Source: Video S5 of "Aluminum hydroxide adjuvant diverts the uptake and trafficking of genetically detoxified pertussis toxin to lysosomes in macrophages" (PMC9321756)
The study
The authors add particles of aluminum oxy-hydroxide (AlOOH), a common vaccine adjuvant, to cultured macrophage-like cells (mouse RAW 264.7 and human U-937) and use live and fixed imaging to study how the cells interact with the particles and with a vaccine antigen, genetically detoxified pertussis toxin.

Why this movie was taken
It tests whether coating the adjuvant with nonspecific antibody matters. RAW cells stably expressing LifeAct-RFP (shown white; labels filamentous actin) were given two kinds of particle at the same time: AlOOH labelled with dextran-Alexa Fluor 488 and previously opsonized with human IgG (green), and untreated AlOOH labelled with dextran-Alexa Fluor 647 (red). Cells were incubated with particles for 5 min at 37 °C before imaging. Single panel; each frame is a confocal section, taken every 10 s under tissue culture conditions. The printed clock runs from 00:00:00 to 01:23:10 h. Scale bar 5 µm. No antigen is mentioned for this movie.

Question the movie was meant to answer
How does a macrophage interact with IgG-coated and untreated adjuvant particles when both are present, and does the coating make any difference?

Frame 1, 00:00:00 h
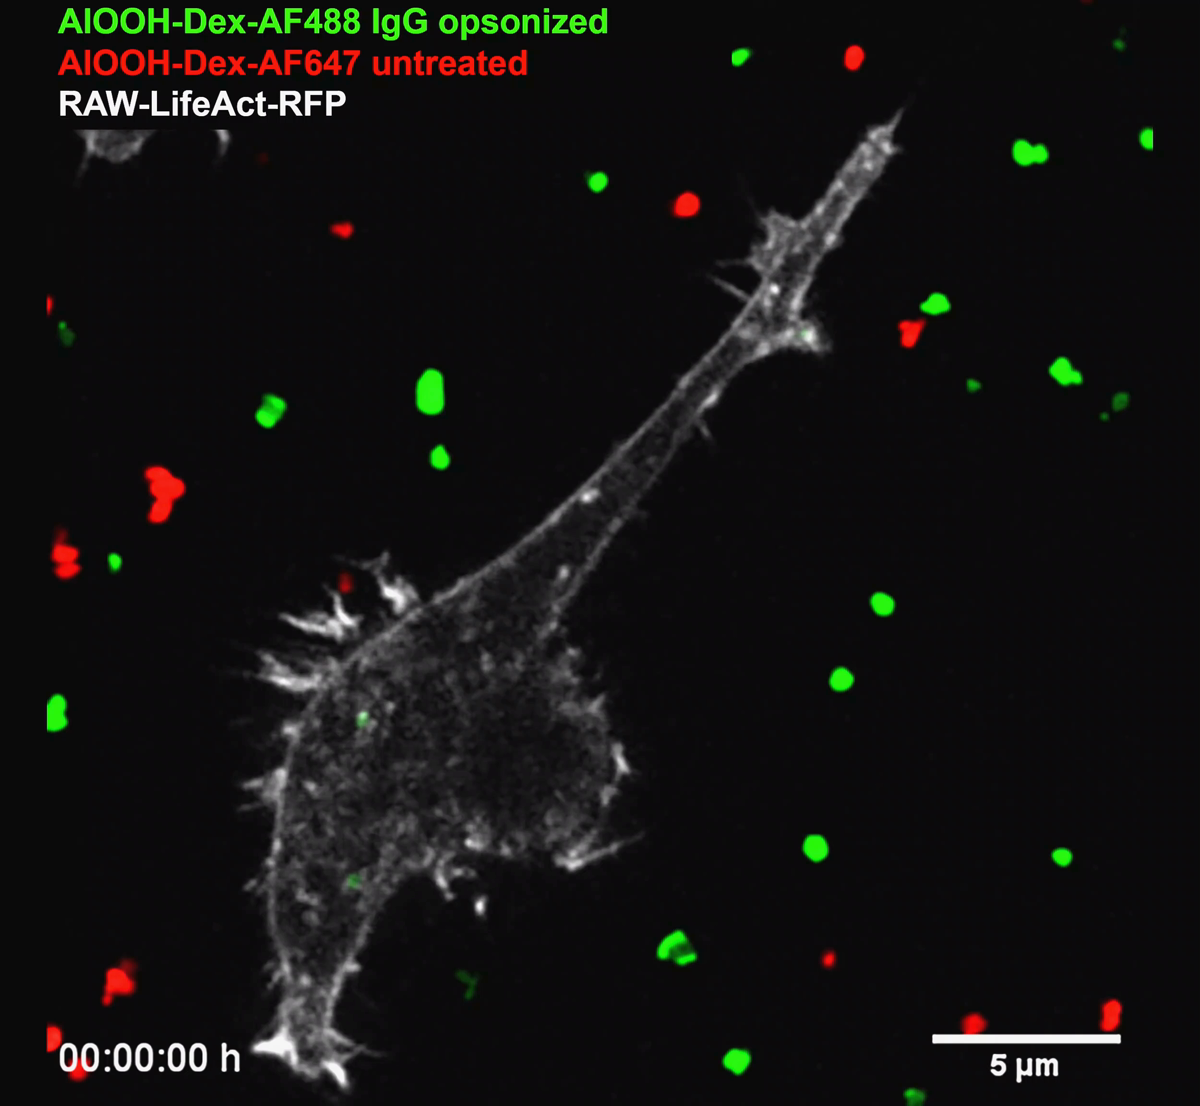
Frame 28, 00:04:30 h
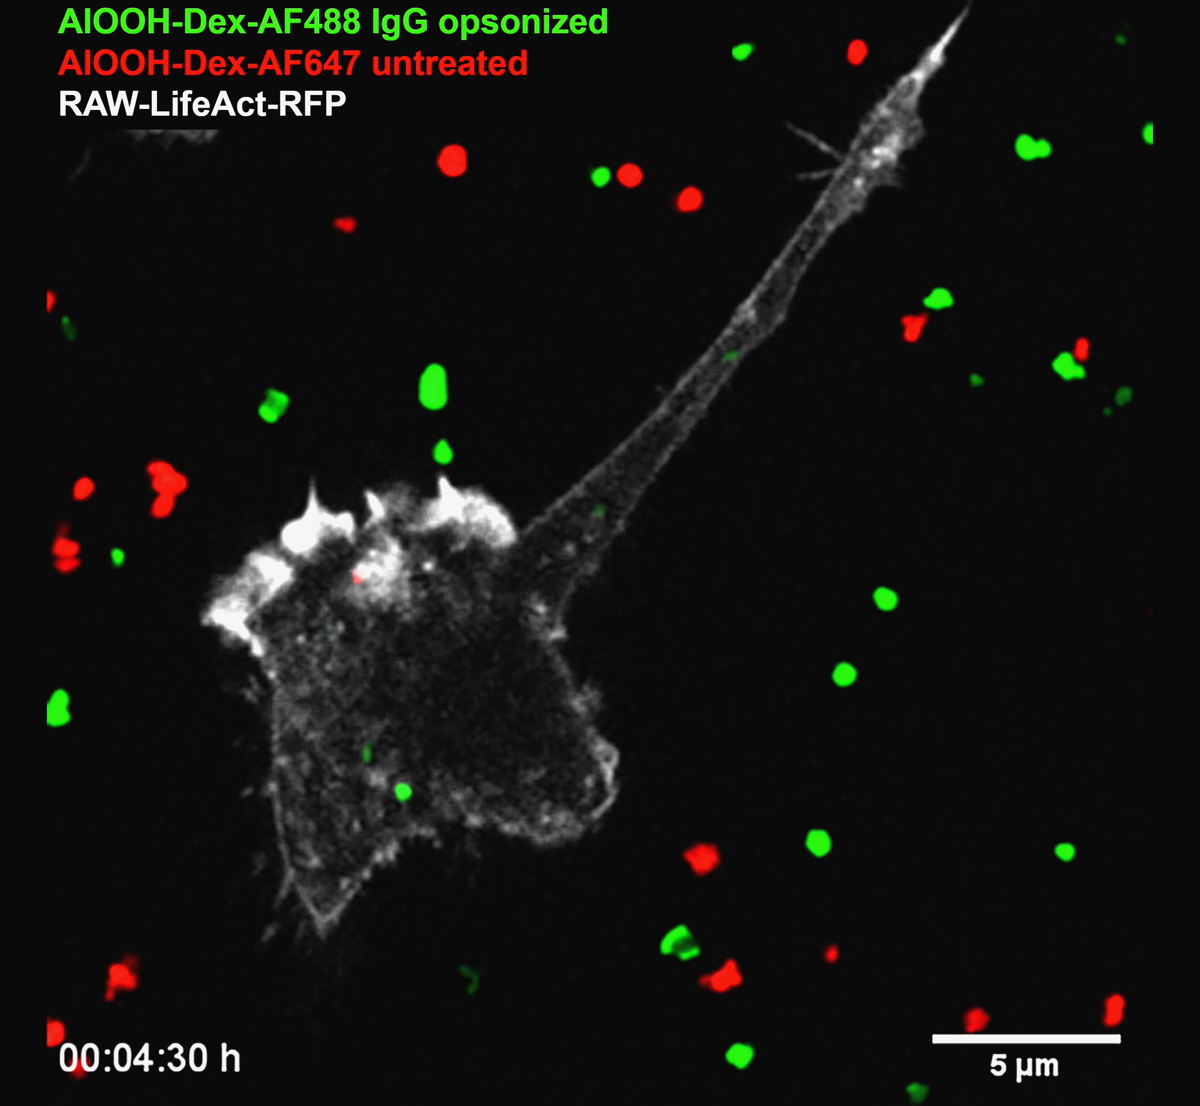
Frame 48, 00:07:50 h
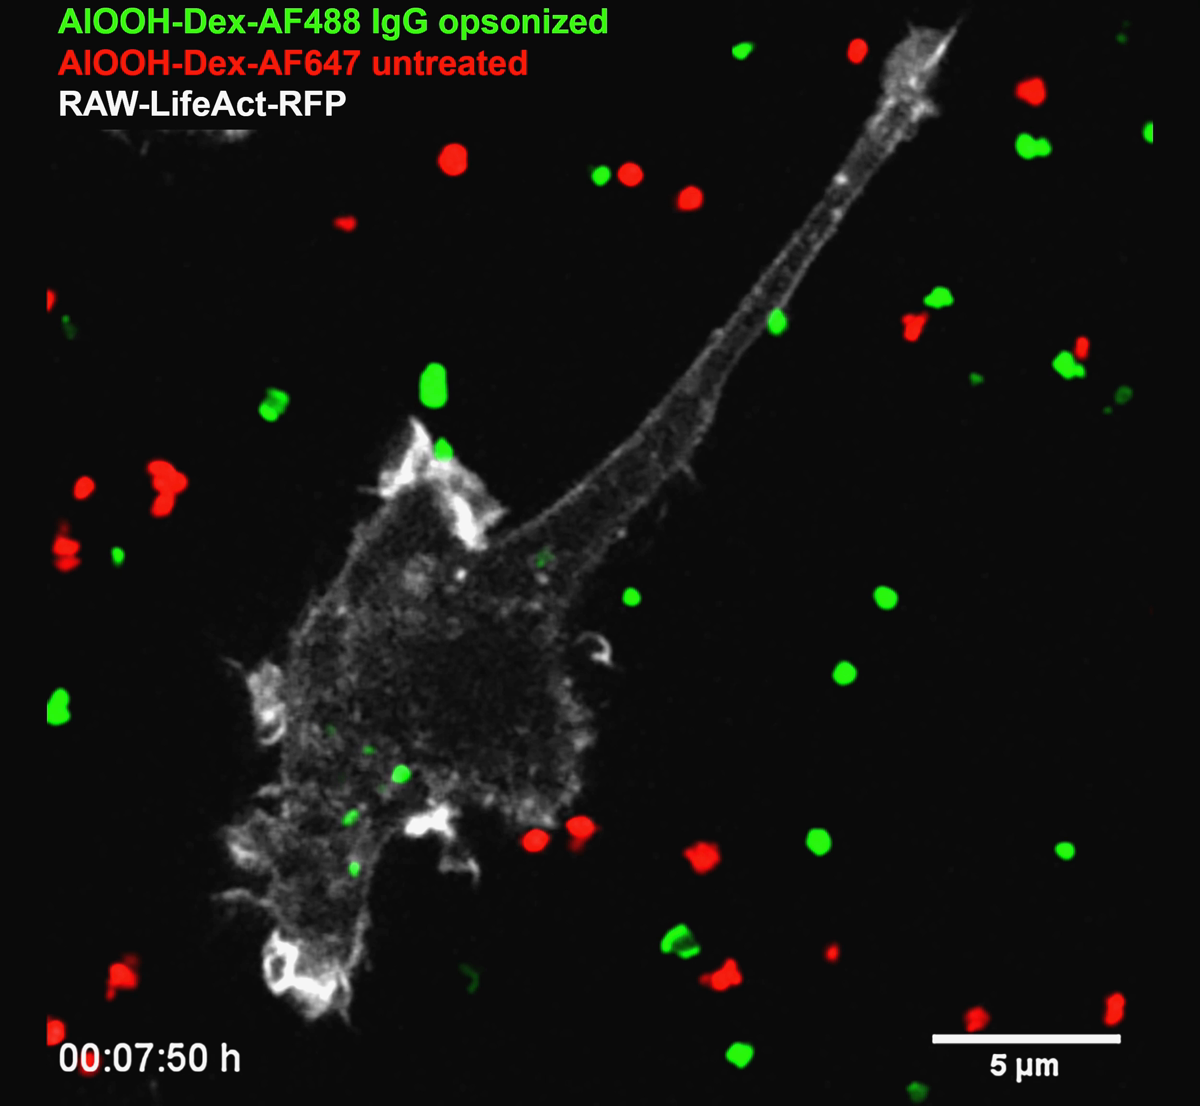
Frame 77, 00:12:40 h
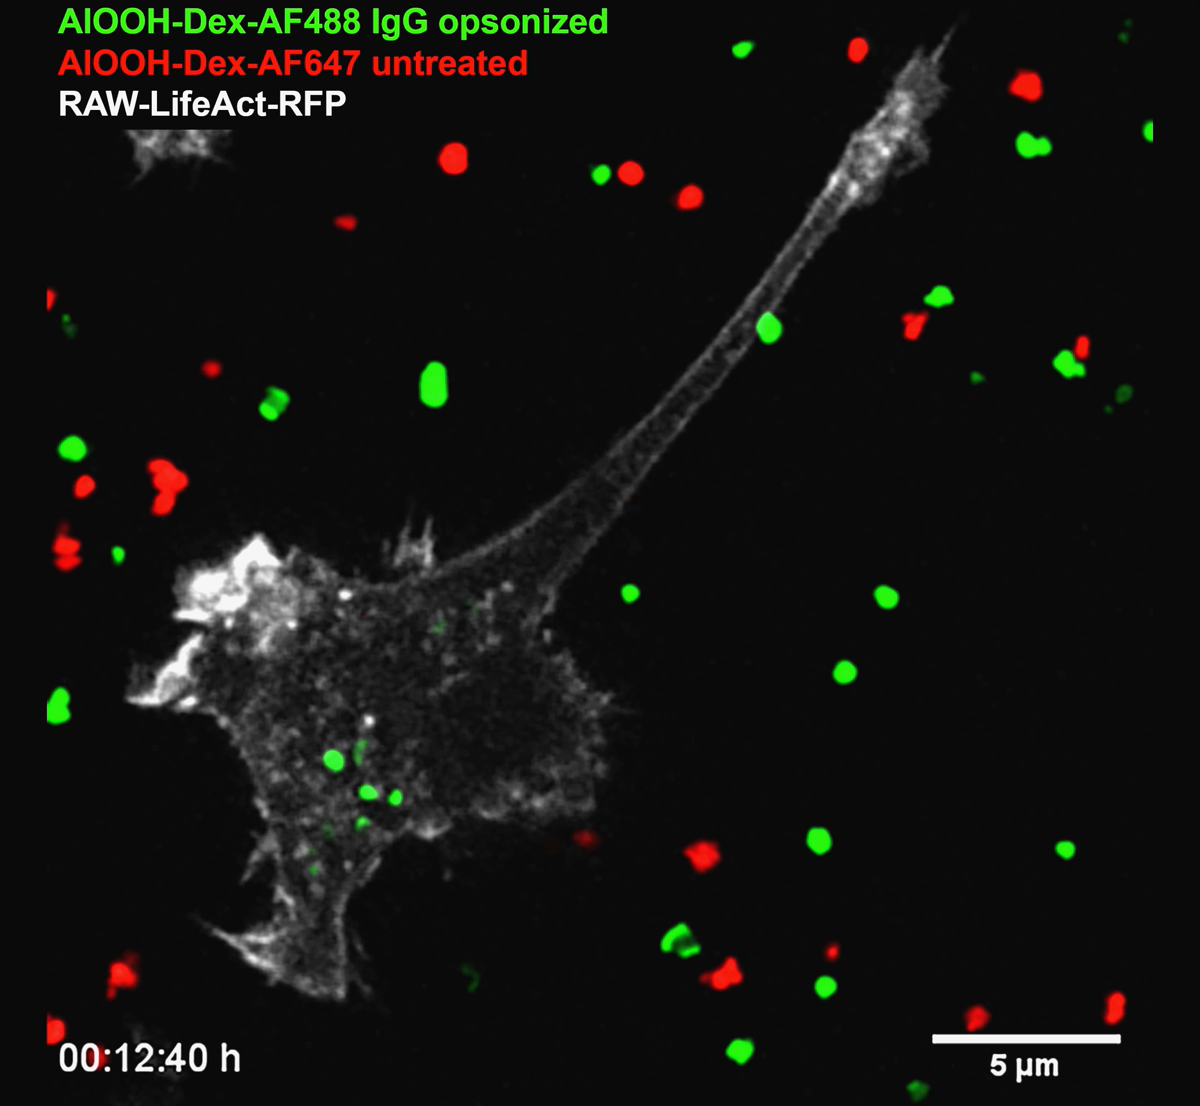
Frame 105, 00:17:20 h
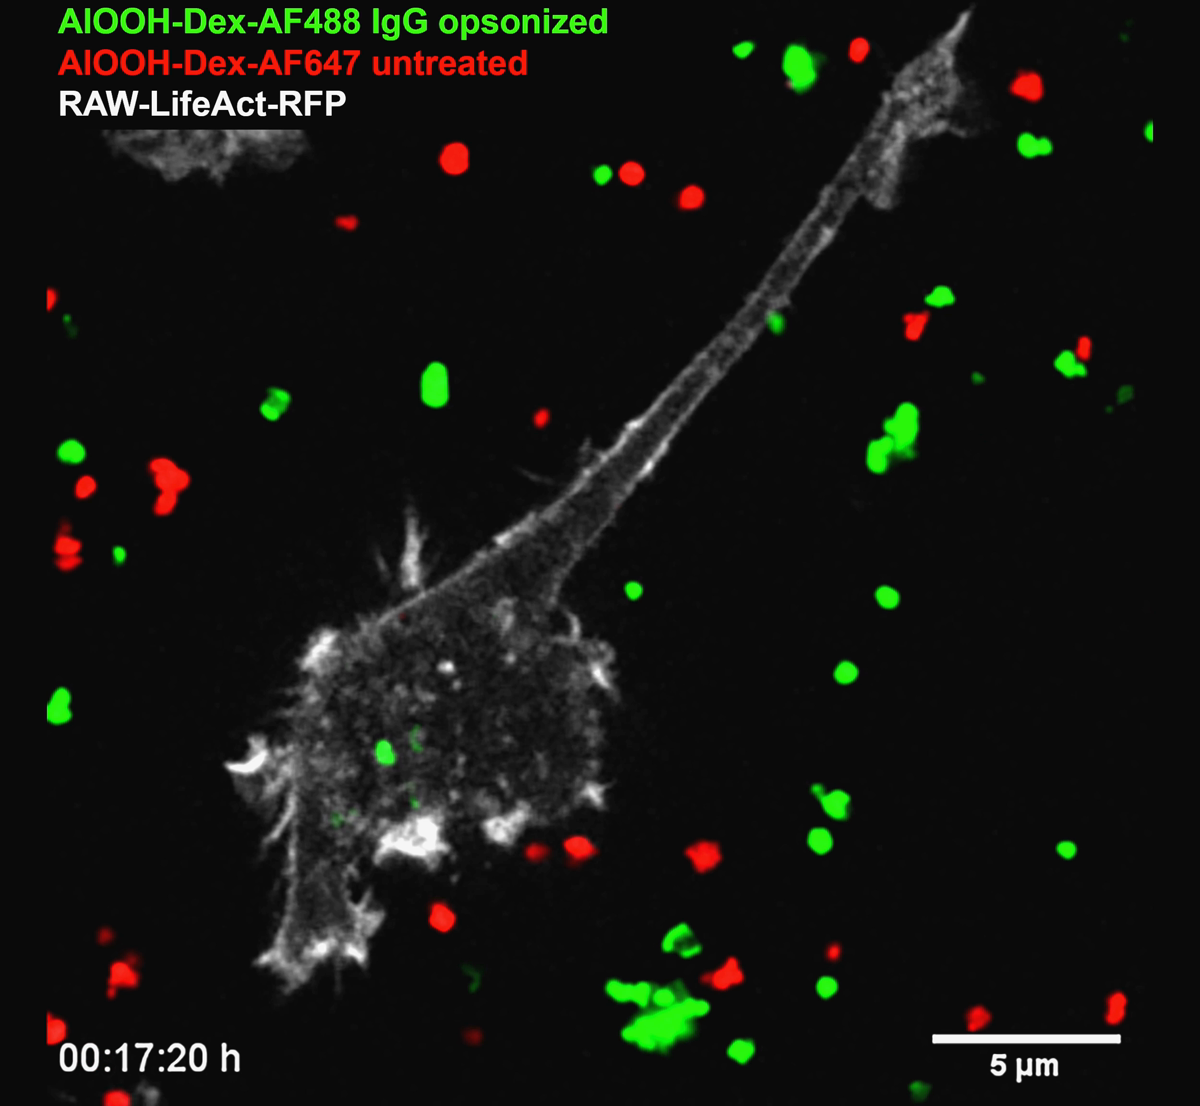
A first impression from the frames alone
IgG-coated adjuvant accumulates inside while untreated adjuvant accumulates at the border of the same cell. Frames show opsonized signals inside the outline rising from two to about fourteen (count from the notes). At most one or two dim untreated signals are seen inside at any time, while untreated particles gather along the lower border after about frame 400. Both types share one cell, medium and actin machinery, so this is an internal comparison. Inference: the coating raises the rate of completed engulfment, probably through Fcγ receptors, more than the rate of contact or sticking. The limits are one cell, single sections, no dye swap, and more, often larger, opsonized clumps settling nearby.

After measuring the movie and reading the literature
Antibody-coated vaccine adjuvant enters the macrophage more
In the one macrophage filmed with both kinds of vaccine-adjuvant particle, antibody-coated particles build up inside while very few uncoated ones are seen there, as the paper itself reports; but both kinds also gather at the cell's edge, and two uncoated particles were seen inside.

One macrophage was offered IgG-coated (green) and untreated (red) aluminum adjuvant together. The first reader saw coated particles collect inside and untreated ones at the lower border, and inferred that coating raises completion of engulfment more than sticking. That inference needs fates per contact in 3D, a dye swap and a receptor block. Only a rough two-dimensional fate test was possible, and it does not settle the matter.

The inside half is real in this one cell. Coated objects inside rise from 2.3 to about 10 per frame while untreated ones average below 0.5. Settled supply differs only 1.1-1.4 fold, and in the 200-400 px2 class, equal outside, inside counts are 2.0 against 0.07.

The border half needs correcting. Untreated clumps gather at the lower right edge from about frames 399-416, but coated particles sit at the edge in nearly the same numbers late and outnumber them in frames 251-400. The late red clumps are large and had under 17 minutes. Untreated adjuvant does enter: one particle was swept up by a ruffle, hidden by bright actin, seen inside, then lost from the plane, and another moved inward near frame 432. Red is therefore undercounted to some degree. In Video S3 another RAW cell holds many untreated particles within 17 minutes, so the ratio here should not be generalised.

Of particles tracked touching the cell, 7 of 27 coated and 1 of 28 untreated ended inside (p 0.025), but at a stricter depth it is 3 of 23 against 1 of 23 (p 0.61), and the tracker missed one red entry. Ring actin is also weak evidence: bright at 12% of coated, 4% of untreated and 8% of random border observations, with untreated ahead early. Clear actin structures on coated clumps are individual cases.

The best explanation remains that IgG adds phagocytosis to baseline uptake, mainly because the source paper says so for this movie and Fig. 4c shows it in many cells using one dye. Fc gamma receptors are inferred. The finer idea has precedents: Fc density raises internalization of small beads with little effect on attachment (PMC3632606), and one macrophage leaves an attached uncoated bead while engulfing coated ones (PMC11596049). What is left as new is the fate of bound AlOOH per contact, which is unproven here. The finding is already reported in its main part and overstated at the border.

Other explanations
1. Size and timing: late red border clumps are mostly large (about 800-1500 px2) with under 17 min of contact; interior green median is 292 px2. 60% a contributor to the red border cluster; 10% as main cause of the interior gap, because 200-400 px2 objects still differ 2.0 vs 0.07. Against this dismissal: green clumps may fragment into that class, so size matching is imperfect.
2. Red cargo missed through focus, display or actin masking: seen for 1 particle, and a lower threshold raises late red to about 3.6 objects. 15% as main cause; likely a partial undercount.
3. Dye effect (AF647 dimmer or lost inside): red outside is bright, but there is no swap in the movie; Fig. 4c uses one dye and still shows the effect. 10% as main cause.
4. More or earlier green supply, including green already inside at frame 1: settled ratio only 1.1-1.4. 10% as main cause.
5. This cell is poor at taking untreated particles: Video S3 has many inside by 17 min in another RAW cell. It limits generalising the ratio but does not explain why this cell takes green.

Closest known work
Nearest: PMC9321756 (source, opened in passages): same movie and same uptake conclusion, quantified in many cells. Left as new: only the border-versus-interior split and fate per contact on AlOOH, both unproven here. 
PMC11596049 (opened in passages): single macrophages given IgG-coated beads and an uncoated bead at once; the coated cluster is engulfed while the attached uncoated bead is not, unless coupled. Same-cell contrast; differs in polystyrene and micromanipulation. 
PMC3632606 (opened in passages): Fc density has little effect on attachment, except 1 um beads at high density, but raises internalization of 0.5-2 um beads. Same idea as 'completion more than sticking'; differs in separate samples and polystyrene. 
PMC8175083 (abstract only): tighter Fc-receptor ligand clustering raises engulfment mainly through initiation. 
PMC2527561 (abstract only): bound versus internalized unopsonized beads.

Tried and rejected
First segmentation returned no output, replaced by half-resolution versions. Contact fates were kept only as suggestive: p moves from 0.025 to 0.61 with the depth criterion, tracks break with focus and clump splitting, some green 'entries' in the picture sheet are still in a cup or lie at the thin tail, and a red entry was missed. Ring actin: strong actin at 11.8% of green, 4.1% of red and 7.6% of random border observations, but median ring actin at green is below random border, and before frame 160 red exceeds green (14.3% vs 6.6%). Rejected: 'untreated never enters'; 'border accumulation is special to untreated particles'; any receptor claim (untested).

